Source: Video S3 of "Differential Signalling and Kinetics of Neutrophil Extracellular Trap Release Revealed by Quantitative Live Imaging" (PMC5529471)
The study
The authors film primary neutrophils from healthy donors and develop a semi-automatic, area-based image analysis to count neutrophil extracellular traps (NETs, DNA expelled from the cell) and to tell them from cells that have only become permeable to dye. They test several stimuli and signalling inhibitors.

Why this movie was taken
It compares two stimuli derived from Staphylococcus aureus. Left panel: heat-killed bacteria opsonized with human serum, which cannot produce toxins. Right panel: toxins, i.e. filtered supernatant of an overnight S. aureus culture, without bacteria. The panel labels name the outcome the authors expect and should not replace observation. Magenta: Hoechst 33342, a DNA dye loaded into the cells beforehand. Green: Sytox Green, a DNA dye that cannot cross an intact plasma membrane. In each panel the larger yellow box is a magnified view of the smaller one. Printed clock (h:min) 00:00 to 04:12, about 6 min per frame. Scale bars 50 µm, insets 10 µm.

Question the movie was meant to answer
How do the Hoechst and Sytox Green signals change in number, size, shape and timing under each stimulus, and do the two differ?

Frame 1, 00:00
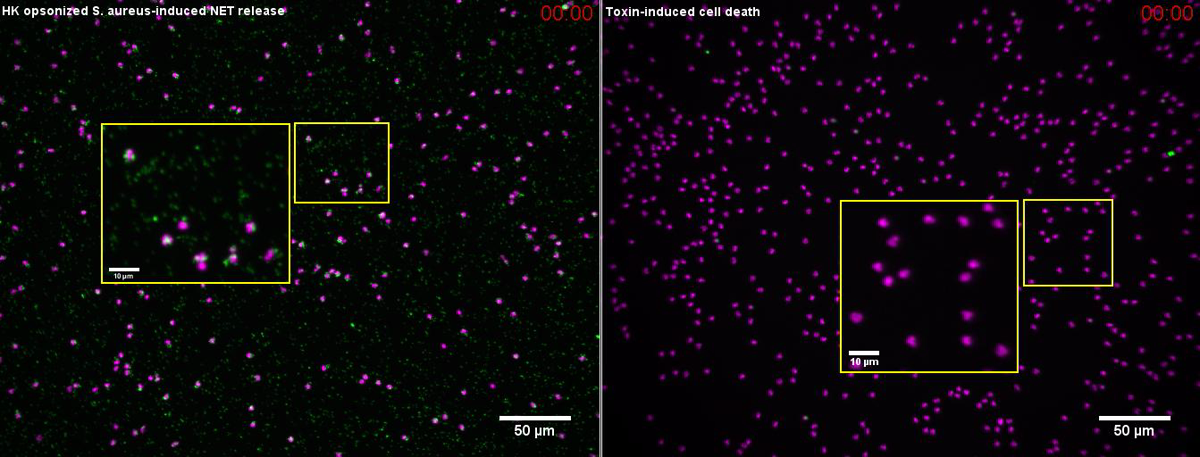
Human neutrophils are short-lived phagocytes that recognise serum-coated bacteria through Fc and complement receptors, then engulf them and attack them with oxidants and granule proteins. In other work, some stimulated neutrophils go further: the chromatin decondenses, the nuclear envelope and plasma membrane fail, and DNA spills out as a NET. Staphylococcal toxins can instead perforate the plasma membrane, killing the cell without necessarily expelling its DNA. Both routes admit Sytox Green, so the dye alone reports lost membrane integrity; the size, shape and spread of the stained DNA must separate a NET from a leaky cell.

At the start, neutrophils in both panels hold their DNA in small, compact, Hoechst-labelled nuclei. Toxin-exposed cells almost all exclude Sytox, so their membranes are still intact. On the other side, Sytox marks countless specks far smaller than nuclei, most likely the heat-killed bacteria, whose damaged envelopes let the dye in. Many specks sit against or over neutrophil nuclei, suggesting that bacteria are already bound or engulfed, although a flat image cannot separate the two. Some overlap could also come from neutrophils that are already permeable. No cell shows spread DNA yet. The toxin field holds more cells, so fractions will compare better than raw counts.

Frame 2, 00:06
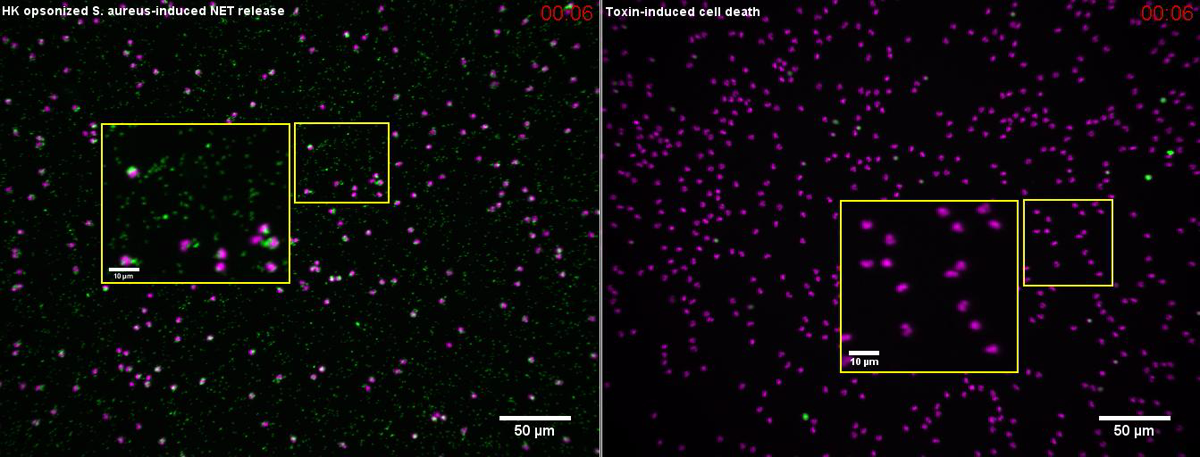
Neutrophils facing opsonized bacteria are crawling and gathering their targets. Their nuclei have changed position within six minutes, while many free bacteria, including a loose group near the upper cell of the magnified region, stay put; the cells are therefore moving rather than drifting with the fluid. Several nuclei now have a brighter, larger Sytox-stained clump at one side, as expected if bacteria are collecting on the cell or in phagosomes beside the nucleus. This strengthens the case for binding or uptake: the stain is lumpy and off-centre, whereas a leaky cell should stain throughout its nucleus. Some nuclei with more even overlap remain ambiguous.

Toxin-exposed neutrophils also shift position and nearly all still exclude Sytox, so they remain alive and motile. Only a couple of additional compact Sytox-bright spots appear, probably the first isolated membrane failures. Nuclei stay small in both conditions, with no spread DNA that would indicate a NET.

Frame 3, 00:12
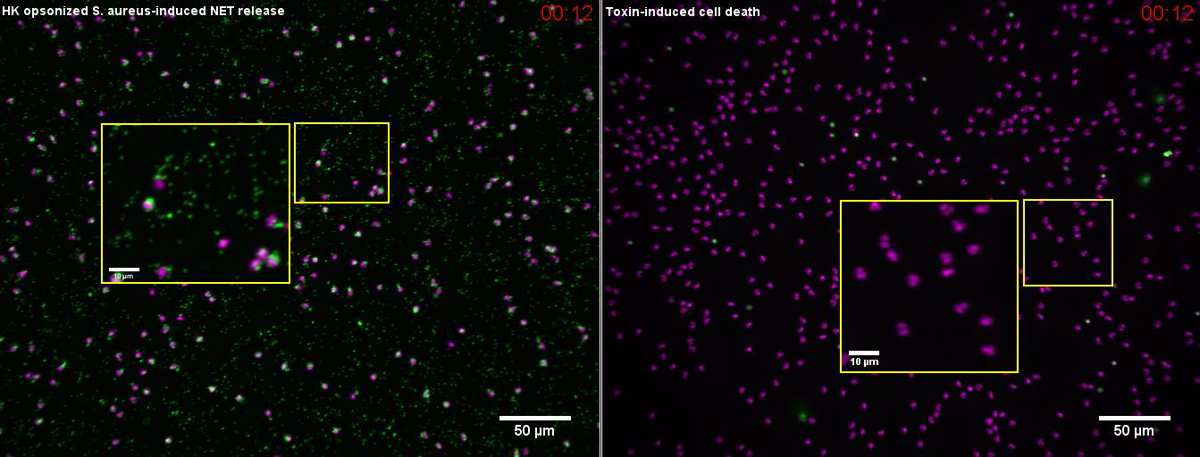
Neutrophils facing opsonized bacteria keep crawling and appear to be carrying their bacterial load with them. In the magnified region, the clump-bearing upper cell has probably moved about 12 µm, still with Sytox stain along one side, although six-minute gaps make its identity uncertain. A second nucleus with little Sytox has arrived beside the loose bacterial group, which stayed put. More nuclei now carry off-centre clumps, consistent with continued binding or phagocytosis, probably through Fc and complement receptors. Their DNA remains compact, so there is no sign yet of NET release.

Toxin-exposed neutrophils are still shifting position, and nearly all exclude Sytox. A few new small Sytox-bright spots suggest sporadic membrane failure rather than a population-wide response. Two earlier bright spots are now faint and blurred: their DNA may be dispersing, but drift out of focus would look the same, so they cannot be counted as NETs.

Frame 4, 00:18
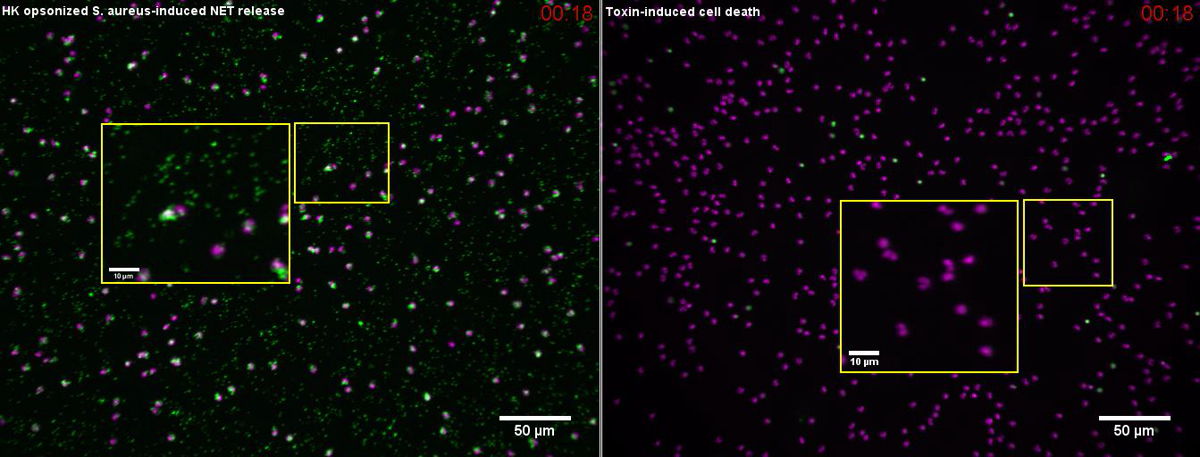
Neutrophils facing opsonized bacteria keep sweeping up targets as they crawl. In the magnified region, the upper two cells have probably moved about 7-11 µm and now lie side by side. The larger Sytox-stained clump covers the place where a bright, separate bacterium sat six minutes earlier, so that bacterium has probably been bound or engulfed. The loose group nearby is still mostly in place, which suggests that capture depends on where a cell crawls. The three-cell cluster has also broken up, so contact with neighbours is brief. Sytox overlaps part of one upper nucleus, and early permeability cannot be excluded there, but the lumpy edge favours bacterial cargo. No DNA has spread beyond compact nuclei.

Toxin-exposed neutrophils shift much less, remain overwhelmingly Sytox-negative and show only scattered compact bright spots. The faint, blurred spots seen at 00:12 are no longer evident, making drift out of focus more likely than growing NETs.

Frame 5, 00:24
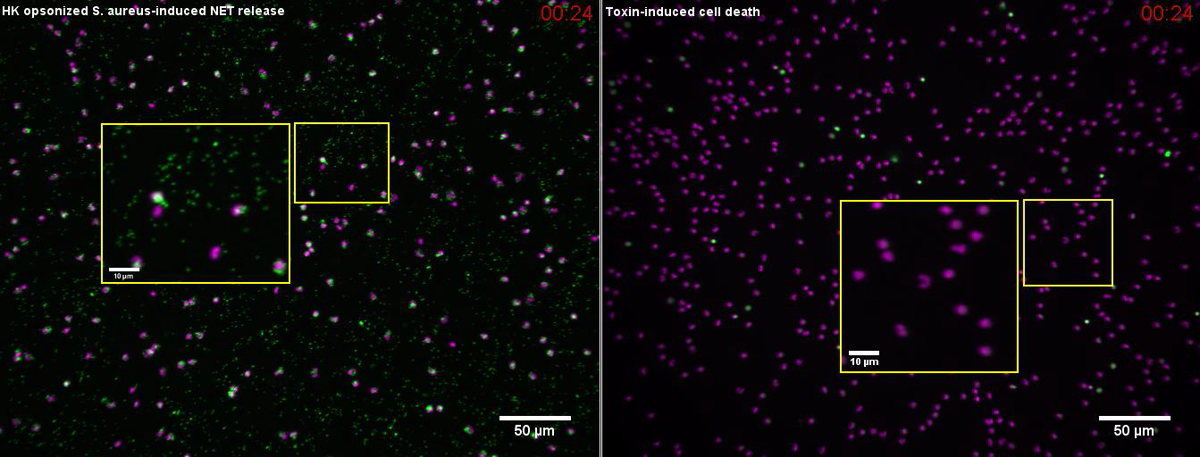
Neutrophils facing opsonized bacteria are still hunting as they crawl, and one capture is now fairly easy to follow. In the magnified region, the cell to the right of the touching pair has probably moved about 6 µm, onto a spot where separate bacteria lay at 00:18, and it now carries bright Sytox specks on that side. Binding or early phagocytosis fits best, though simple overlap is possible. The touching pair has moved and reoriented together; its brighter member carries a short tail of specks, which looks like attached bacteria rather than extruded DNA because the nucleus beside it remains compact. That nucleus now overlaps Sytox more fully, so early permeability there stays open. Two nearby cells hardly move, so motility varies, and the loose bacterial group away from these paths mostly stays put.

Toxin-exposed neutrophils have largely stopped crawling: about one in ten shifts more than 2 µm in this step, against nearly three in four during the first. Conspicuous Sytox-bright nuclei have not become more common, but the first faint Sytox is appearing in compact nuclei, about a quarter of which now exceed the level nearly all showed at the start. This is probably the first sign of toxin-made leaks, before any visible nuclear change.

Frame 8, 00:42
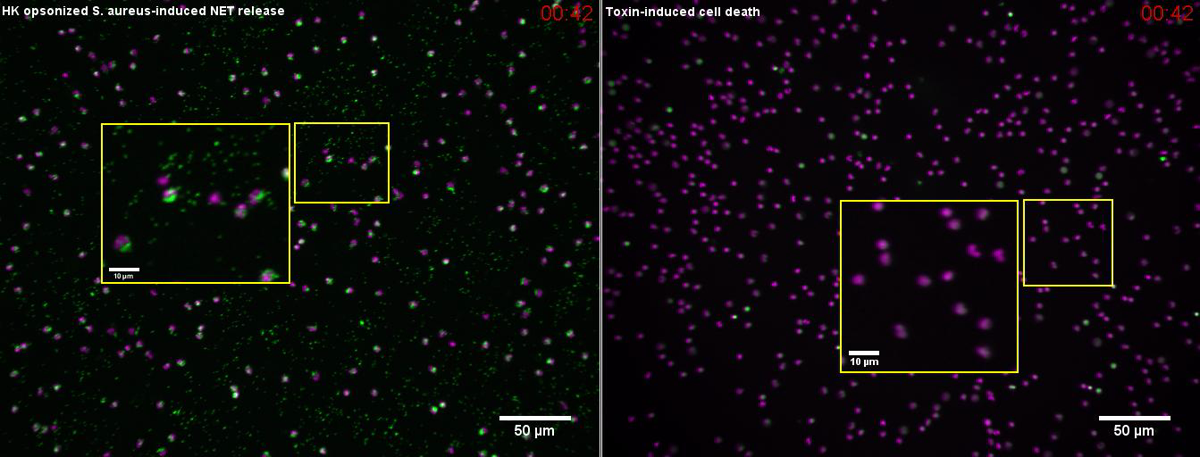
Neutrophils facing opsonized bacteria now seem to be shifting from hunting to holding their catch: about a third still move more than 2 µm per step, against half at 00:24. Free bacterial specks have thinned since 00:18 while an unvisited loose group kept its number, as expected from capture. In the magnified region, the touching pair separated by 00:30. The lightly loaded cell passed around its partner, while the heavily loaded one slowed and stayed in place from 00:36. In that loaded cell, Sytox has resolved into clumps flanking a nucleus that is still partly Hoechst-only. This weakens the 00:24 suspicion of early permeability and favours bound or engulfed bacteria. A cell that arrived at 00:30 also sits still beside a broad Sytox crescent, while a nearly cargo-free neighbour moved about 4 µm in the final step. Heavy uptake may hinder crawling, but these few cells cannot prove it. No DNA has spread.

Toxin-exposed neutrophils are becoming leaky before their nuclei change size. Faint Sytox now marks about 60% of nuclei, yet their typical width is still about 4 µm. Nuclei without cargo in the bacterial field show no such rise, so the dye probably enters through toxin-made pores. A horseshoe-shaped nucleus has become compact, and only the first few nuclei look broader and paler.

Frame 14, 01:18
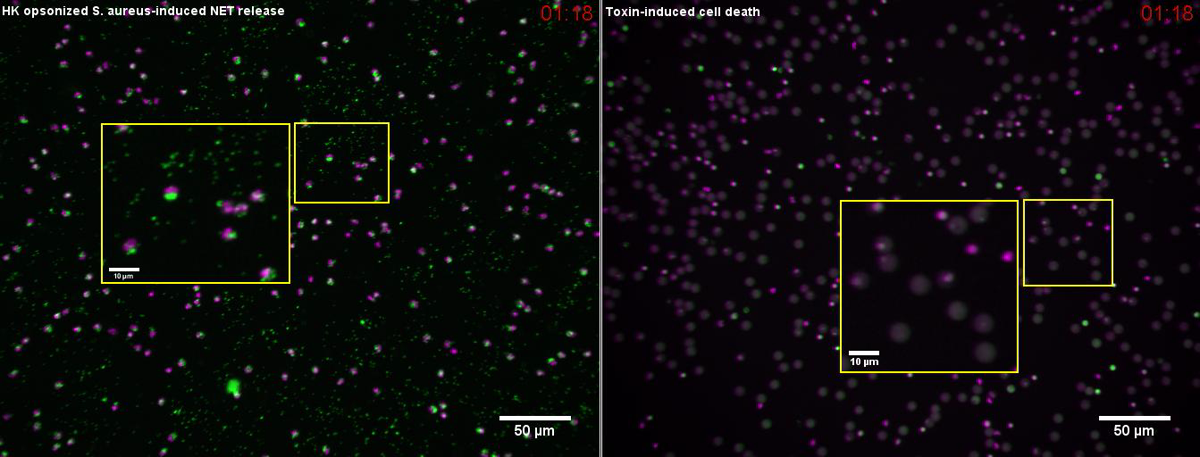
Toxin-exposed neutrophils are now undergoing a widespread, staggered nuclear swelling, in nuclei that have mostly already begun to leak. From 00:48 onward, one compact nucleus after another rounds up, reaching roughly 6 µm from about 4 µm, and by now about half have done so. In cells followed one by one, faint Sytox usually builds for about half an hour while the nucleus is still compact, and only then does it expand. A few compact, Hoechst-bright nuclei remain among the swollen ones, so a focus shift cannot explain this; toxin injury is more likely. Leukocidins or other pore-formers probably let in dye and upset ion and water balance, so that chromatin loosens. Hoechst looks dimmer chiefly because the same DNA is spread over a larger area: the total per nucleus falls only about 7% as it swells. The DNA stays in discrete discs, so this is not NET release.

Among neutrophils facing bacteria, one abruptly becomes a Sytox-bright patch about 10 µm wide between 01:12 and 01:18, beside a compact, bright neighbour. It is the first NET candidate, though its spread still has to be followed. Elsewhere nuclei stay compact: the heavily loaded magnified cell remains in place with Sytox consolidated on one side, probably gathered bacteria, while lightly loaded cells keep crawling.

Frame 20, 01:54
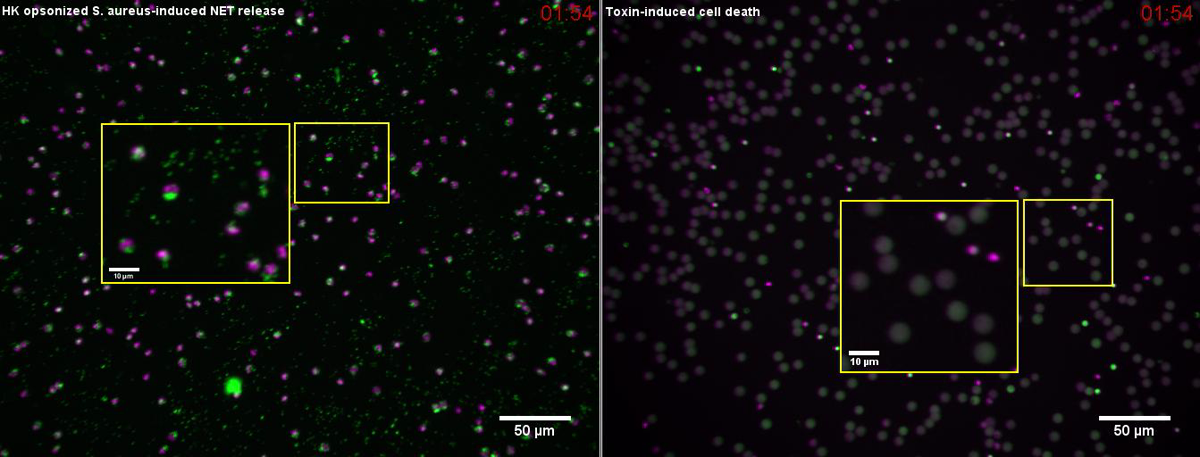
Toxin injury has now reached nearly the whole neutrophil population: almost nine in ten nuclei have rounded into discs, including several in the magnified region, where only about three compact ones remain. Nuclei that swelled earlier stay near 6 µm and do not move, while their Sytox keeps rising. Expansion thus levels off soon after it starts, but dye that began entering compact nuclei goes on accumulating through leaky membranes. The chromatin has probably loosened but remains confined, which argues against NET release. The compact stragglers differ: one already carries a clear Sytox stain, while another, which shifted about 4 µm after 01:18 before stopping, still takes up little and may be less injured. Leaking therefore does not force a nucleus to swell at once.

Among neutrophils facing bacteria, the NET candidate persists and fills out into a rounded, intensely Sytox-bright patch about 11-13 µm across. Its lasting size and brightness strengthen the case for decondensed, exposed DNA, although it has no filaments. Its neighbours do not follow: most nuclei stay compact and lightly loaded cells still crawl, some with specks behind them. The heavily loaded magnified cell remains stationary, its Sytox still confined to one side.

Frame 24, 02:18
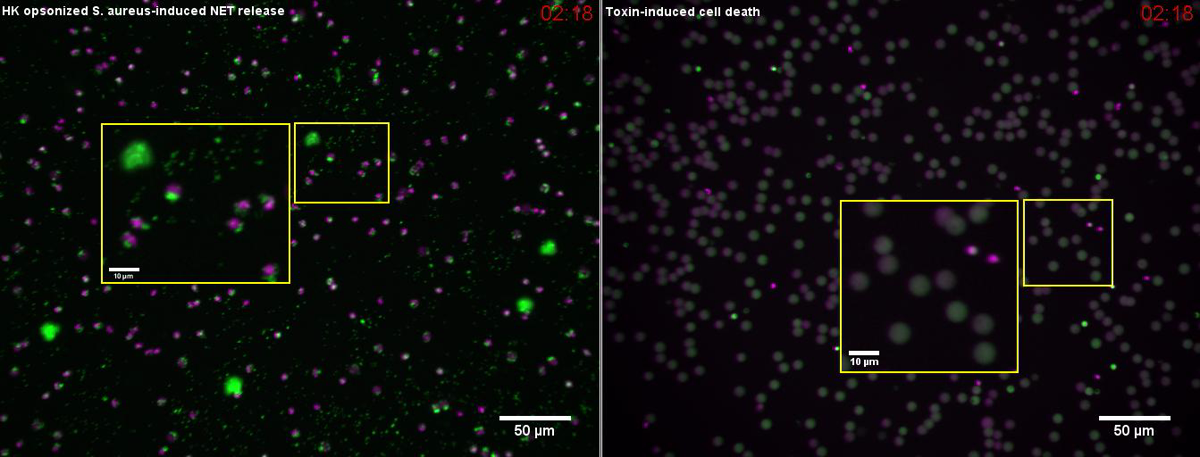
Several neutrophils facing bacteria now appear to be undergoing NET formation, each on its own schedule. Four new Sytox-bright patches join the persistent first one: one is bright by 02:06, two are faint at 02:12 and intense by 02:18, and the last appears in the magnified region. That cell had stopped crawling with a modest load and a nucleus about 4-5 µm wide. Its Hoechst signal dulled at 02:12, then its DNA became a Sytox-filled, uneven patch about 10 µm across within six minutes. Chromatin probably loosened first, before envelope and membrane failure let it spread and take up dye; in PMA-stimulated neutrophils, chromatin likewise fills the cell before the plasma membrane ruptures (PMC6138659). The cell border is unlabelled, so complete expulsion is unproven. The heavily loaded neighbour stays compact, so in this pair the bigger load did not convert first. Most other neutrophils also remain compact, and some still crawl.

Toxin-injured nuclei stay as dim, stationary discs of about 6 µm. One more compact magnified nucleus has swollen, leaving two; one of these is now strongly Sytox-stained yet still small. None expands into a large bright patch, which strengthens the distinction between confined swelling and probable NET formation.

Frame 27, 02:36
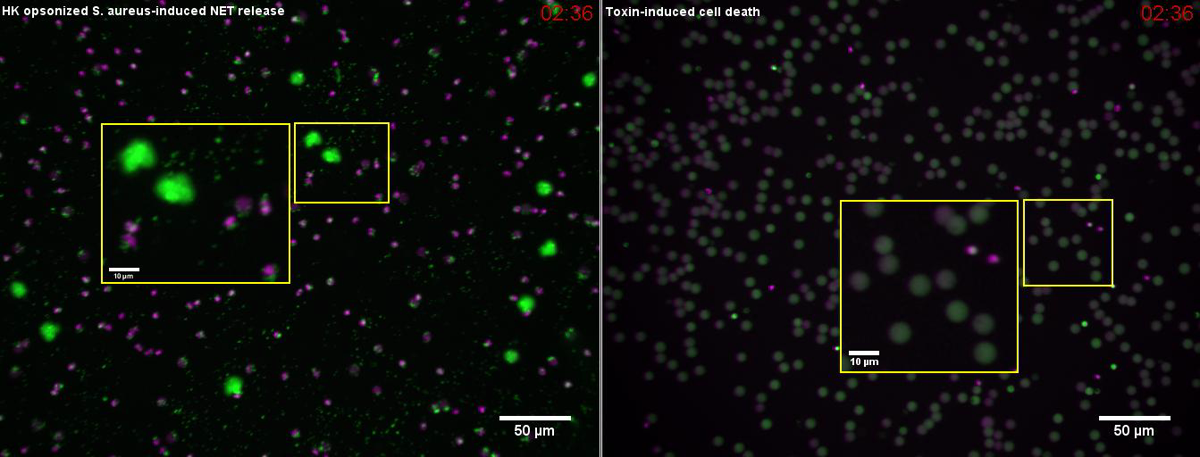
NET formation is accelerating among neutrophils facing bacteria: large Sytox-bright patches rise from five to about eleven in 18 minutes, yet most nuclei stay compact. The heavily loaded magnified cell follows its neighbour, changing from a compact nucleus to an 11-12 µm patch by 02:24, then brightening. It shows no dull stage in the frame before, so any loosening there took less than six minutes. A brighter spot remains where its cargo sat, probably bacteria within the spread DNA. It lagged its lightly loaded neighbour by only minutes, so the order within this pair says little about cargo.

Another cell shows the sequence more clearly: its nucleus becomes a dim, rounded disc at 02:30, then a Sytox-bright patch at 02:36. In the magnified region, a third nucleus enlarges to about 5-6 µm and its Hoechst dulls, while its total Hoechst is roughly kept and little Sytox enters. Chromatin loosening thus probably precedes membrane failure. A compact cell still crawls near the patches.

Toxin-injured nuclei stay as confined discs, shifting slightly further toward Sytox. The two compact magnified nuclei persist; one is filled with Sytox and the other takes up only a little, so dye entry alone has not made the first one swell.

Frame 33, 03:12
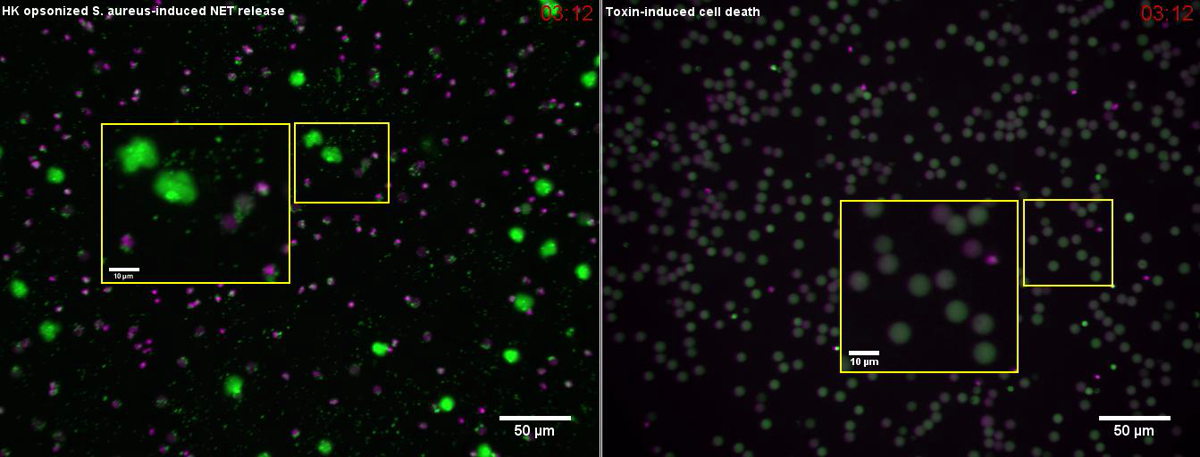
NET formation keeps recruiting new neutrophils among those facing bacteria: large Sytox-bright patches rise from about eleven to nineteen in 36 minutes. Each cell commits at its own time, then converts quickly; one nucleus beside bacterial specks stays dull until 02:48, becomes a dim Sytox disc at 02:54 and is bright by 03:00. Older patches persist as lobed masses 12-13 µm across, with little further spread, so decondensed DNA probably stays around the cell remnant rather than streaming away. Not every swollen nucleus converts: in the magnified region, the enlarging third nucleus takes up only weak Sytox, its neighbour's Hoechst dulls, and a pale disc elsewhere barely changes. Early decondensation, a stalled response or simple leaky death could explain these. Compact cells still crawl, and some contact the patches.

Toxin-injured nuclei remain confined discs. Of the two compact magnified nuclei, the one that had been gathering Sytox since about 01:18 swells abruptly between 02:48 and 02:54. It turns into a dim disc because the DNA it already held spreads out: its total Hoechst and total Sytox stay almost the same while both peaks drop about fourfold. This cell leaked for well over an hour before its nucleus gave way, so here membrane damage came first and swelling later.

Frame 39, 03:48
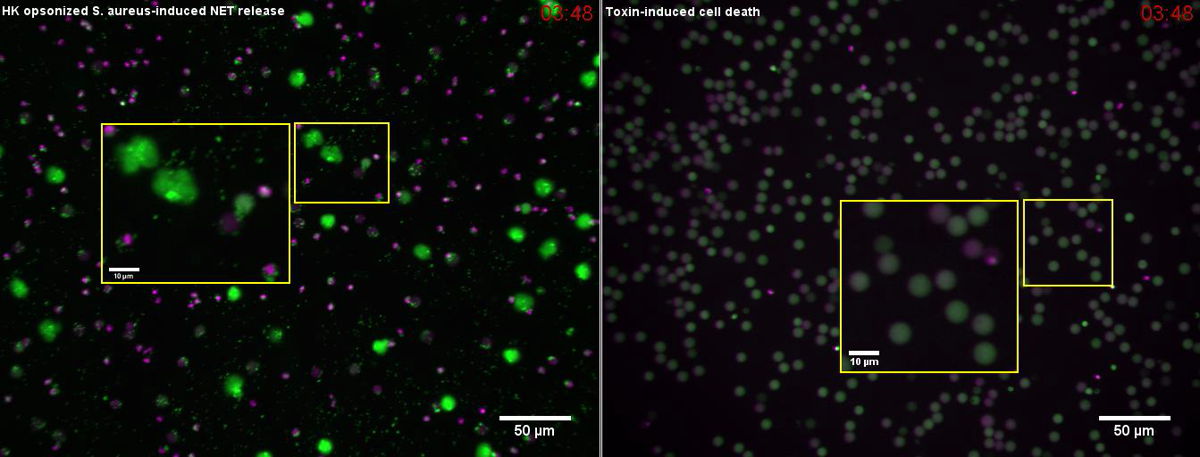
NET formation continues as a staggered wave among neutrophils facing bacteria: about six more cells convert, bringing the large Sytox-bright patches to roughly two dozen. Below the magnified region, several nuclei are already broad and Hoechst-dull before Sytox fills them. One is dull at 03:30 and bright by 03:36, while another turns faint at 03:42 and strengthens by 03:48. This supports chromatin loosening before membrane failure, although one speck-bearing cell still looked compact shortly before becoming a diffuse patch.

In the magnified region, the third nucleus takes up Sytox gradually, remaining a dim disc of about 5-6 µm. That slow entry without spreading fits a leaky or stalled cell better than the abrupt conversions nearby. The two older patches broadly keep their outlines while dimming slightly, perhaps through DNA loss or dye bleaching. Compact cells still crawl.

Toxin-injured nuclei remain confined discs. The last compact magnified nucleus has begun to loosen: its Hoechst peak has fallen by about a third since 02:48, and a dim halo of DNA appears beside its still-bright core from about 03:30. It too had slowly gathered a little Sytox beforehand.

